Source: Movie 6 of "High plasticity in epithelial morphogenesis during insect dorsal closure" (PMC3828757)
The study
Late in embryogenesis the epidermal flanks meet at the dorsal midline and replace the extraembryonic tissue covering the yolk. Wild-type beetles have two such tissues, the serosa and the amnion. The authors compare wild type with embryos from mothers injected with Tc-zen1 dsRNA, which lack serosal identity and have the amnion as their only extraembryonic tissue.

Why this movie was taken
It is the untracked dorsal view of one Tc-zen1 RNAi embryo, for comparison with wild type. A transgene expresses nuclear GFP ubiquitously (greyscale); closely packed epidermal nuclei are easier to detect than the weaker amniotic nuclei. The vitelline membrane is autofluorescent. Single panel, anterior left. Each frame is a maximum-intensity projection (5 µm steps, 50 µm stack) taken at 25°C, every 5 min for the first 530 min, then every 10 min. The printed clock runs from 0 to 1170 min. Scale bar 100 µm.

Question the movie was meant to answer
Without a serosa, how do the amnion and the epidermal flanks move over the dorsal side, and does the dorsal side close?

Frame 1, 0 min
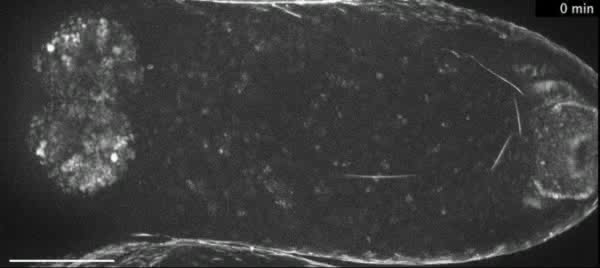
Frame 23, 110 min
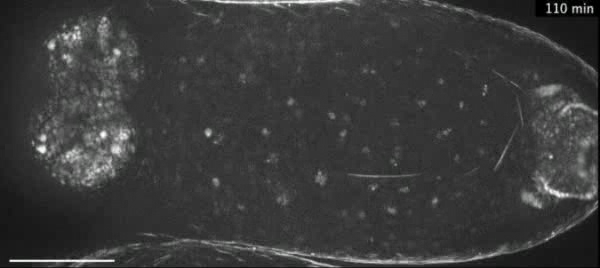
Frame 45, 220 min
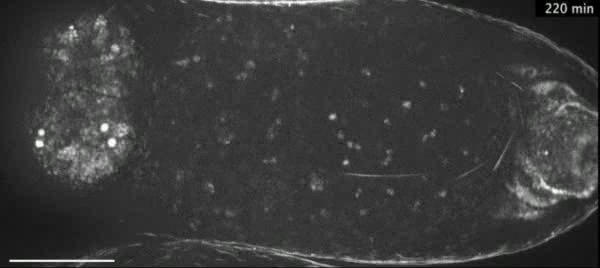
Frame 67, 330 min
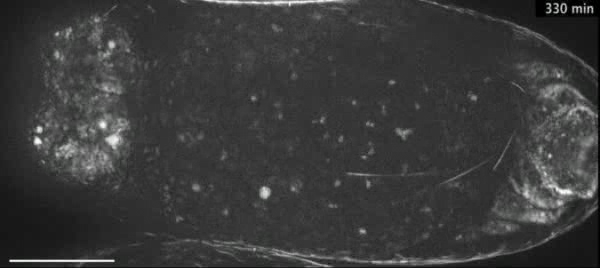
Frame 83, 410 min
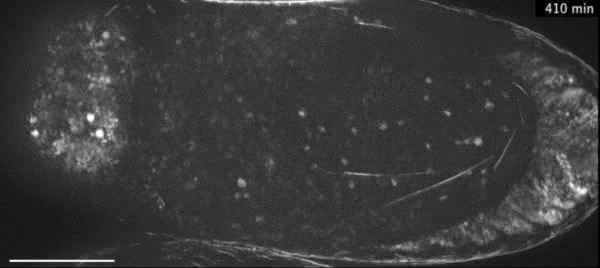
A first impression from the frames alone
Head bodies repeatedly switch from a compact bright sphere to a larger dim cloud and back: likely stem-cell-like mitoses, not dying cells. Seen: each body is usually a sharp sphere about 8 µm across. At times it is replaced in the same place by a dimmer cloud about 13-17 µm wide, then becomes compact again, while its neighbour 15-20 µm away stays sharp. In the pair, the body nearer the midline is diffuse or lost at frames 20, 34 and 49 and sharp at 10, 15, 23-29 and 39-45. Its partner is diffuse at 10, 25, 39 and 54 and sharp at 5, 20, 34 and 49. In two cases (frames 23-25 and 67-68) the diffuse or partly diffuse state lasts into a frame 5-10 min later. Knowledge: nuclear-targeted GFP spills into the cytoplasm when the nuclear envelope opens in mitosis and is re-imported afterwards. Inference: these are large cells that divide repeatedly without leaving their place, as neuroblasts do. Mushroom-body neuroblasts are an attractive candidate, since Tribolium is reported to have two per hemisphere. My notes called the bodies too long-lived for mitotic figures and possibly dying; the bright state is better read as interphase and the cloud as mitosis. Focus or motion artefacts are less likely because neighbours stay sharp, but bodies near the edge of the stack could defocus individually. Reversible nuclear rupture or regulated export is also possible.

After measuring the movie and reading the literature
Bright beetle head cells seem to divide repeatedly
In films made to study how a beetle embryo closes its back, five very bright nuclei in the head of one embryo (and three in two other embryos) repeatedly spill their fluorescent label for about 15 to 20 minutes and regain it, at intervals of roughly 65 to 120 minutes, as expected of stem cells dividing in place.

Nothing in these films labels chromosomes, membranes or neural stem cells, so division and cell type are inferred below; the cycling itself is seen.

The film was made to follow dorsal closure, but its head lobes contain a few unusually bright nuclei. In five of six that were tracked, a sharp sphere turns within about a frame into a dim cloud up to twice as wide, stays so for 15-20 minutes and condenses again in the same place: 26 episodes, four to six per nucleus. Three nuclei repeat about every 65-75 minutes and two about every 90-120. Neighbours keep separate phases. Timing is more regular than chance in four of five; the fifth failed because of a one-frame dip.

Common artefacts explain this poorly. Surrounding texture is unchanged in four of five, but drops to 0.89 around the fifth. Fluorescence in a wide disc is 0.77-1.24 of its compact value while the core falls to 0.44-0.80, so the label mostly spreads, although two nuclei lose some and saturation prevents a proof. No epidermal nucleus of 12 in this film had a multi-frame dip, but four of ten amniotic or yolk nuclei and one of eight wild-type epidermal nuclei did at least once, so only repetition with a period is informative. The nucleus grows between clouds in five of five, strongly in one and weakly in others.

It recurs in two of three other embryos. One wild-type nucleus clouds three times, 76 minutes apart by the clock or 95 by the supplement's interval. In a second Tc-zen1 RNAi embryo one nucleus repeats at about 75 and another at about 112 minutes. The third embryo could not be scored.

The best explanation is large brain neuroblasts dividing in place, releasing nuclear GFP when the envelope opens. I put mitosis at 0.95 and neuroblast at 0.85. No small daughter was resolved. Mushroom-body identity is a guess: Tribolium has usually two such cells per adult hemisphere, but nine type II neuroblasts per embryonic one.

In the passages and figures opened, the source paper does not discuss these cells; Fig. 4C1 shows a pair unmarked. The event is of a known kind: cultured fly neuroblasts with nuclear GFP show the same gaps and growth at 1.3 and 1.6 hours. What remains new is the beetle timing, from eight cells in three embryos. The two tempos rest on six cells in this genotype's first embryo-sized sample, five here and two in the second embryo being all that was counted (seven cells in total); none is shown for wild type. Membrane and histone imaging at 1 min with a neuroblast marker would decide.

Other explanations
Focus or motion: against, outside texture unchanged in 4 of 5, neighbours sharp, separate phases, regular period, seen in 2 other embryos; for, L2 texture 0.89 and GFP loss in U2 and L2. About 0.01 as the general cause.
Compression, saturation, bleaching: spheres saturate at 255, but clouds last several frames and recover. About 0.01.
Dying cells or debris: against, 4-6 episodes with recovery in each of 5 bodies over more than 6 h. About 0.01.
Reversible nuclear rupture or regulated export without division: could spill GFP periodically; does not by itself predict nuclear growth between clouds. Not excluded without a chromatin label. About 0.03.
Divisions of another precursor (epithelial, sensory): two equal bright daughters expected and not seen, but daughter detection is weak here. About 0.08.
Other neuroblast class (type II or another type I) rather than mushroom body: fully open.

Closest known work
PMC3832664 (passages opened) is nearest: cultured Drosophila larval neuroblasts with nuclear GFP, same gaps at nuclear envelope breakdown, growth between divisions, 1.3 h and 1.6 h cycles. Differs: fly, larval, culture. What is left as new: the same signature in living beetle embryos and a beetle interval.
PMC12055003 (passages opened): nine type II neuroblasts per hemisphere in Tribolium embryos, about 13 um, mitotically active by PH3; fixed, no cycle length in the passages read.
PMC6978414 (passages opened): usually two mushroom-body neuroblasts per hemisphere in adult Tribolium.
PMC4117572 (passages opened): late live imaging with the same nGFP line; no dividing brain cells in the passages returned.
PMC12705995, PMC4786423 (not opened): live-imaging papers; abstract openings do not mention it.

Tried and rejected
Defocus, compression and death tested and judged unlikely. A resolved daughter and a fixed displacement across clouds were sought: displacements are small and mixed with head drift, so no support. Automatic tracking in s2 jumped to other structures and missed the middle cloud as an event; the montage was used. L1 regularity failed as scripted (p = 0.11). The generic detector missed half of B1's and L1's events and flagged some non-head nuclei. Continuous shortening of the slow cycle did not repeat in s6. WT s4 could not be scored.

